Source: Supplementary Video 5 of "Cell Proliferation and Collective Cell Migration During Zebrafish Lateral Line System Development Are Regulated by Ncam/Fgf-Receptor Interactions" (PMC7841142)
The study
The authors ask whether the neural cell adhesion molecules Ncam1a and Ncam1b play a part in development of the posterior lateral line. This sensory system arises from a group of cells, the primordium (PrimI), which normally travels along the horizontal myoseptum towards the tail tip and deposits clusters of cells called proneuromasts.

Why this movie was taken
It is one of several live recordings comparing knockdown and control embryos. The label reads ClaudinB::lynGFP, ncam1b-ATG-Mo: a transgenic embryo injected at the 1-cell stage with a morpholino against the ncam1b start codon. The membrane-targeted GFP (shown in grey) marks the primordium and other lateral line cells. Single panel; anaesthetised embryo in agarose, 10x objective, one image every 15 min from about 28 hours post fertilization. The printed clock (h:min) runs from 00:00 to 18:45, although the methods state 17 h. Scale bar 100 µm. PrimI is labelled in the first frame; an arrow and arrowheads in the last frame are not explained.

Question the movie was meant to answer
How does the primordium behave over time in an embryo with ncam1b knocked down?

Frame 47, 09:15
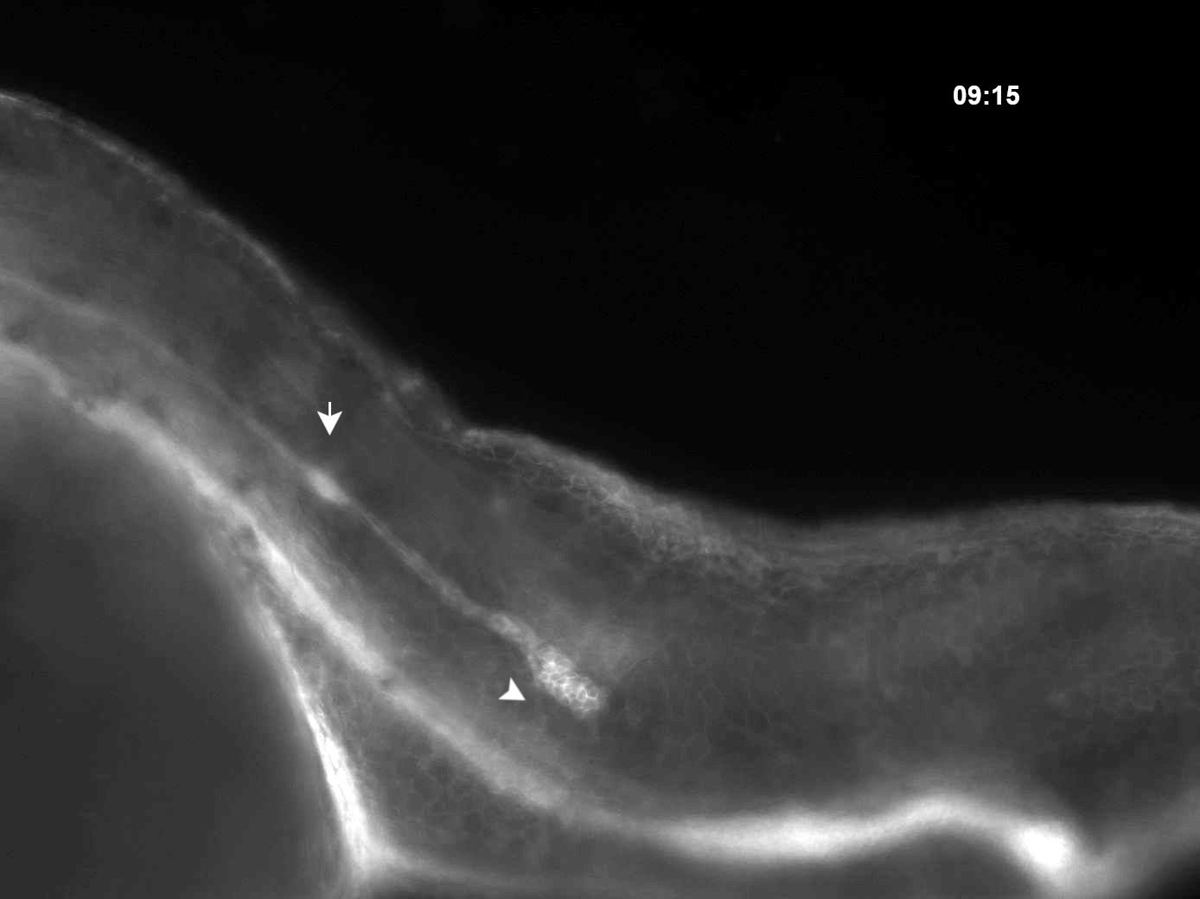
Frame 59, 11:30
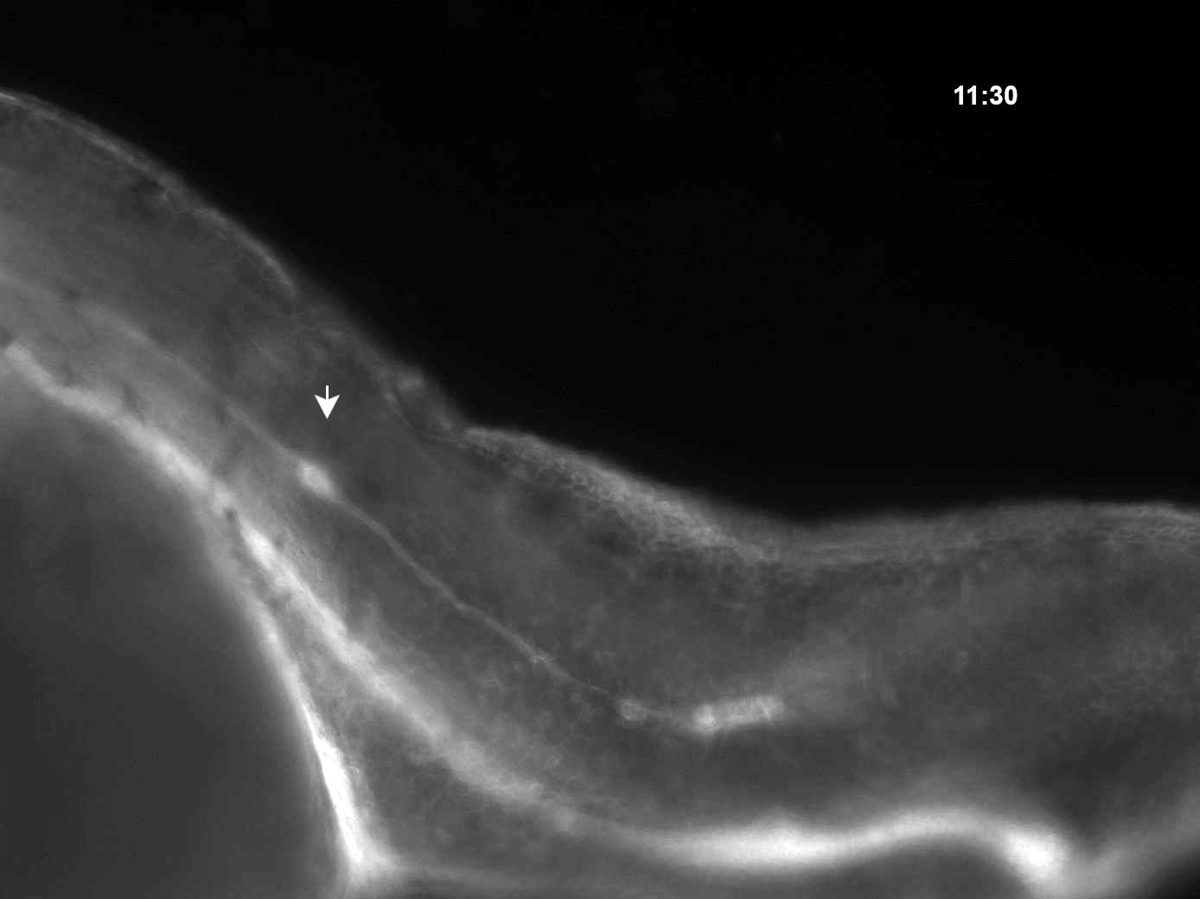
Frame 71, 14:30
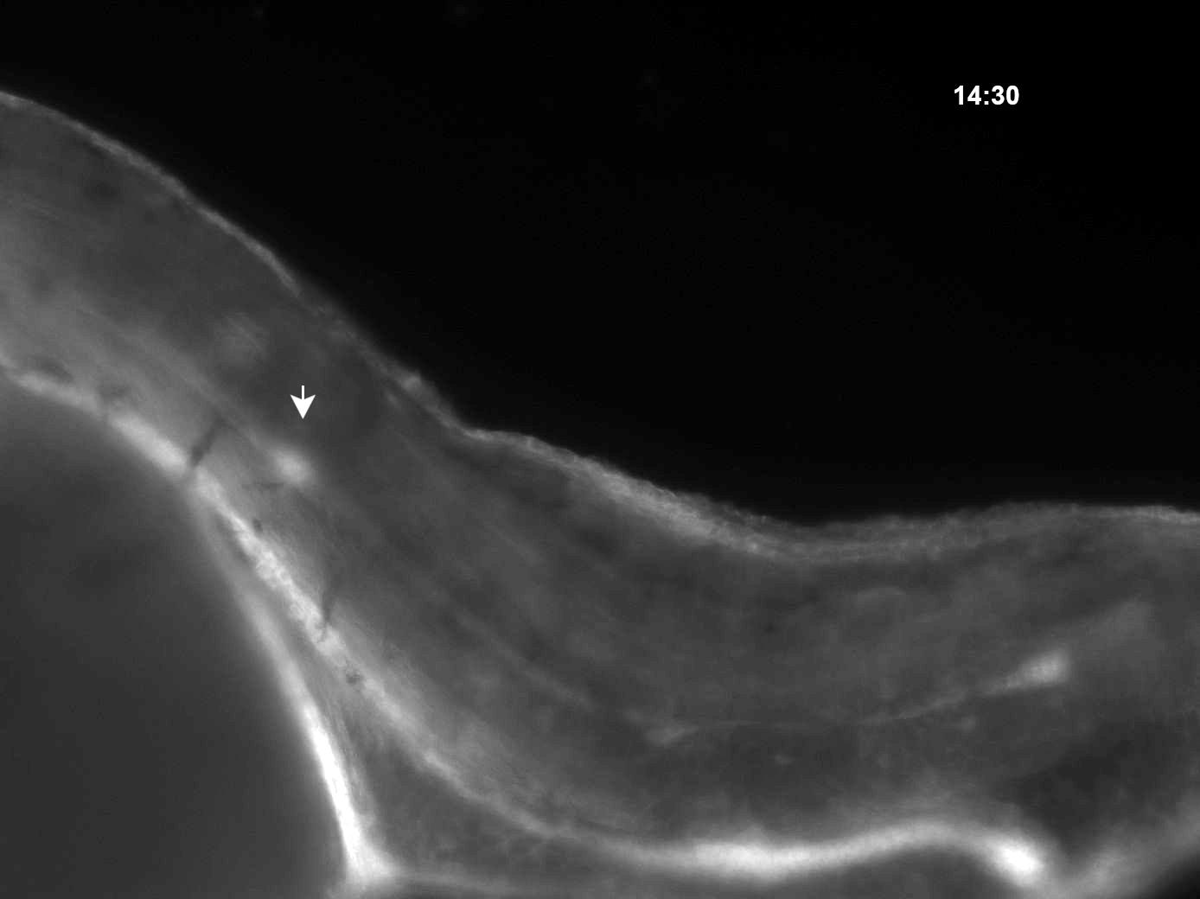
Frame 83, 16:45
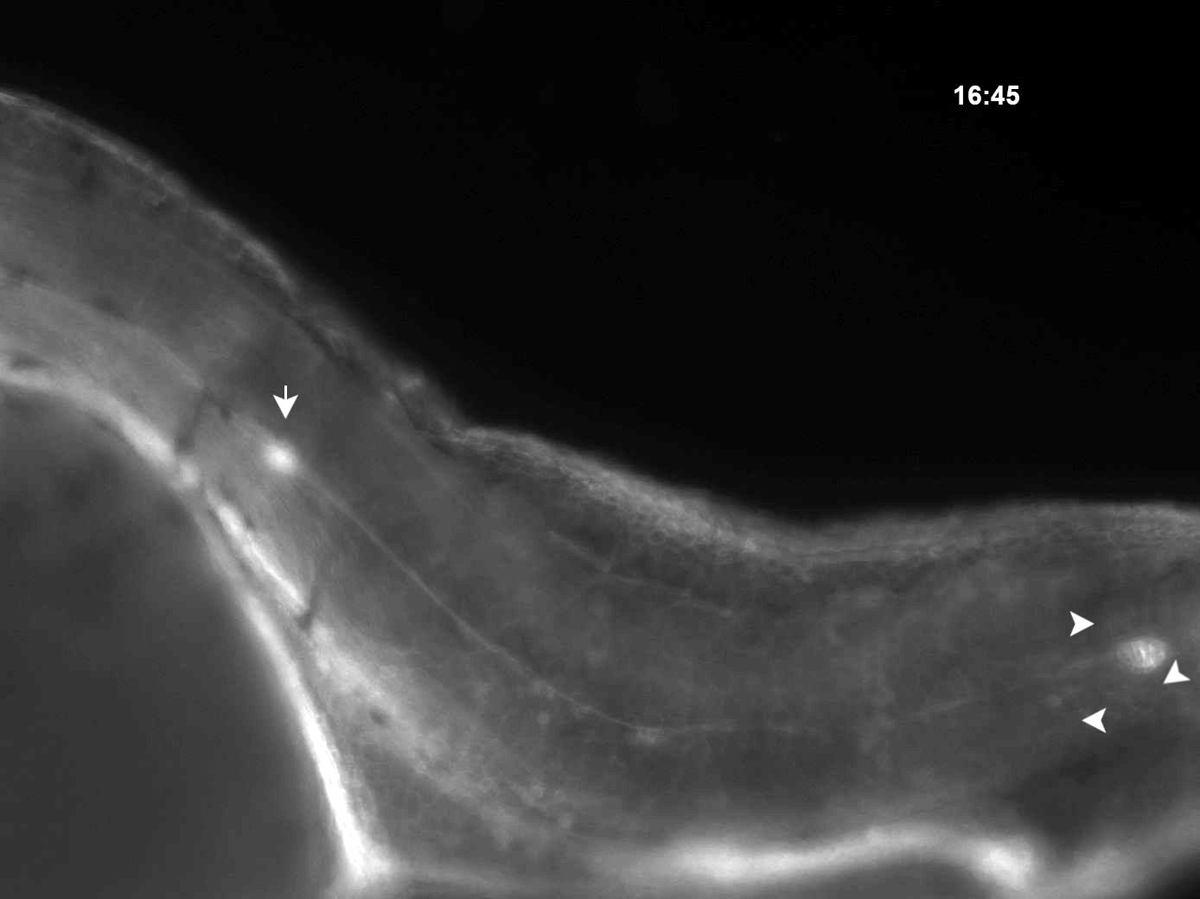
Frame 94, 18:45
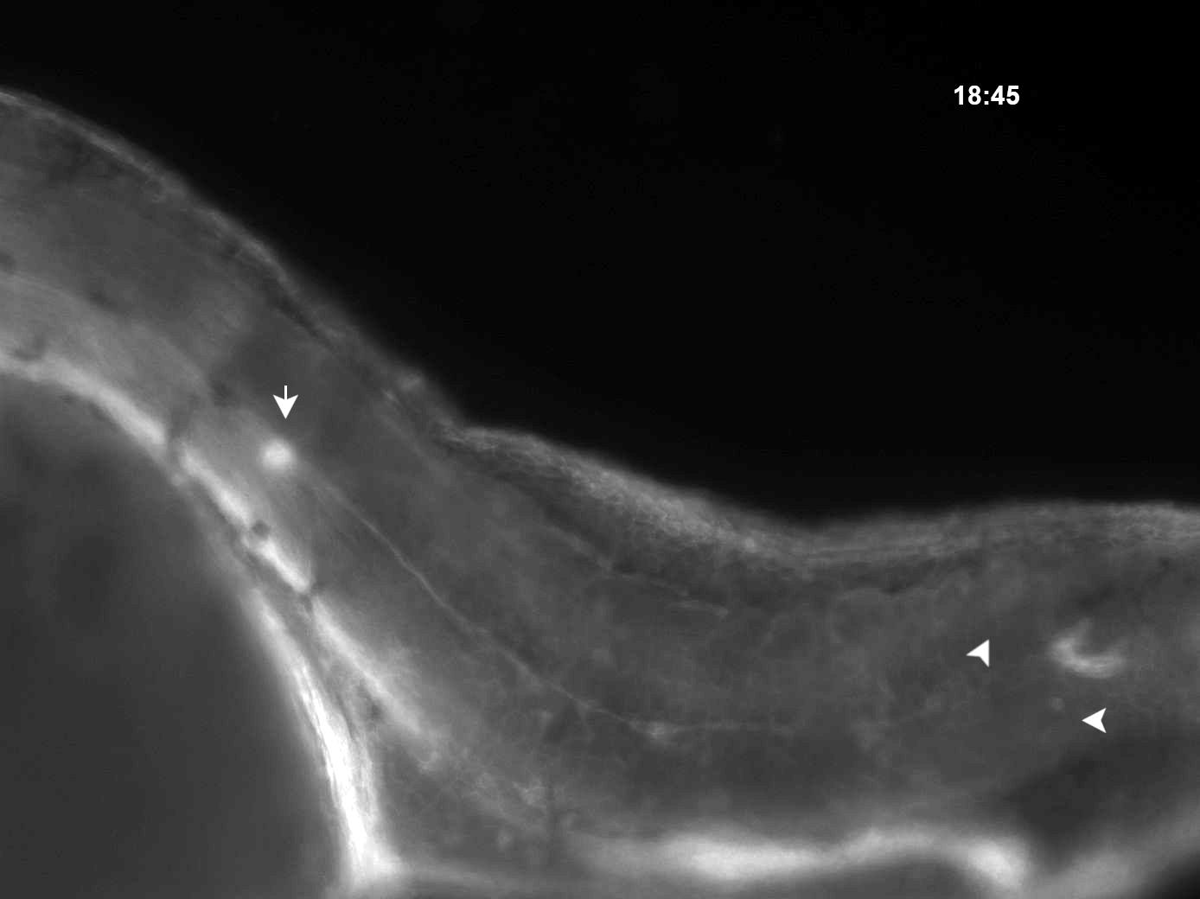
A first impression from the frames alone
The primordium reverses as one cohesive body and returns headward beside its own strand. Frames: the tip stops after 15:45, the front bulges ventrally (16:00-16:30), the cohort rounds up (16:45), then re-elongates and moves headward at roughly 30 µm/h, ventral to the strand laid on the way out. Known: primordia meeting an interrupted Cxcl12a trail can make U-turns. Inference: leading cells looped round rather than the two ends swapping roles. Travelling beside the old strand rather than on it could mean the used trail is depleted of ligand or occupied by interneuromast cells and nerve. That would make a reversed cohort follow leftover chemokine at the stripe's ventral edge.

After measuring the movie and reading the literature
Stray sensory cell group loops back headward
In this one knockdown zebrafish embryo the migrating cell group that builds the lateral line really does stop, turn and move back towards the head for about two hours before curling again, but the authors label and report this U-turn themselves and earlier work already describes the looping.

What cannot be tested comes first: no cell is tracked and no chemokine or receptor is visible, so which cells lead, and why the group turns, remain inference. What is seen is one headward run in one embryo, in 13 distinct images.

The primordium does reverse. It travels tailward at about 69 µm/h, slows after 15:45, reaches its furthest point at 16:45 and then moves headward at about 23 µm/h by centroid, 28 µm/h by leading edge. It shortens from 60 to 43 µm and re-elongates to 70 µm as one body. A small spot beside it barely moves. Trunk texture near it is stable to about two pixels, but two other regions shift by 7-10 px, one of them headward. Tissue movement therefore contributes a little and cannot account for a 59 px run.

Two parts of the description need correcting. The group does not keep a lane beside its strand: its midline is at most 12.6 µm ventral of the outbound one, half its width, with at least 57% overlapping the outbound swath; the offset falls to 0.5 µm and the headward third ends 12 µm dorsal. The reader also omitted the ending, a dorsal curl that the authors label 'tailwards'.

The likely mechanism is that the leading pole loops round: the front bulges ventrally while the strand is attached at the upper head-facing side, and the new tip emerges below it. The round stage hides the poles, and Video 6's reversal does not settle the matter, so I give this about 65%. The depleted-trail, ventral-edge idea fits poorly: the old path is crossed, and in Video 6 the reversed group moves along its strand.

Sustained headward migration occurs in 2 of 4 ncam1b-knockdown movies seen, both picked by the authors to show it, and in neither of two controls in the frames sampled. A persistent one-way curl is spoken against by Video 7, where the second turn has the opposite sense.

None of this is new. The movie carries 'headwards' and 'tailwards'; the text cites Videos 5 and 6 for backward migration; Supplementary Figure S9 shows and names the U-turn; the Discussion attributes it to reduced cxcr7b. PMC1847803 already describes the primordium doubling upon itself with its leading region in front and suggests a partly depleted trail. Loss of eya1, with reduced ackr3b (cxcr7b), gives similar stalls and U-turns (PMC11459259). Only the speed and the brief offset in one embryo are added.

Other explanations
1. Pole swap (rear cells become leaders): not excluded, as no cells are tracked and the round stage hides identity. Against: ventral bulge at the old front, new tip below the strand attachment. About 30%.
2. Used trail depleted or occupied, cohort follows the ventral edge (first reader): needs a maintained offset. The test came out against it in 1 of 1: offset 12.6 to 0.5 µm, front crossing dorsally. Video 6's reversed cohort moves along its strand. No cxcl12a was seen here, so a depleted trail as such is untested. About 10%.
3. Local cxcl12a gap as cause of the turn: the paper scores cxcl12a present in all morphants, but that may not resolve a local gap. About 15%.
4. Tilt, drift or tissue displacement as main cause: regional shifts up to about 10 px against 59 px of cohort movement. Under 5%; a small contribution is likely.
5. Trunk bend, mounting or morphant malformation contributing to the stall: not testable, not excluded.

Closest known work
Nearest, PMC1847803 (opened, passages): citing earlier work, says a primordium meeting an interrupted SDF1 trail sometimes (one tenth of cases) doubles upon itself in a U-turn so that its leading region stays at the leading edge, and suggests the used trail is partly depleted of SDF1. Same: loop-round turn and depletion idea. Differs: interrupted trail, not ncam1b knockdown.
PMC11459259 (opened, passages): eya1-deficient primordia stall, make U-turns and move back headward, with reduced ackr3b (cxcr7b) and normal cxcl12a. Same behaviour and receptor change; different gene.
PMC7841142 (source, opened): reports this very turn.
PMC8631670, PMC5393887, PMC7688310: seen in search only.
Left as new: only the measured speed and brief offset in one embryo.

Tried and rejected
Scale-bar detection failed in checks, succeeded in a check. Automatic strand tracing was unusable after frame 80. Clock crops missed the printed time; times come from the supplied sheets. Tissue displacement rejected as main cause, though two of three regions shift by 7-10 px. Depleted-trail, ventral-edge idea not supported by offsets or Video 6. Persistent one-way curling: counted against by Video 7. Correction to my first version: the window holds 13 distinct images of 17, not 11.

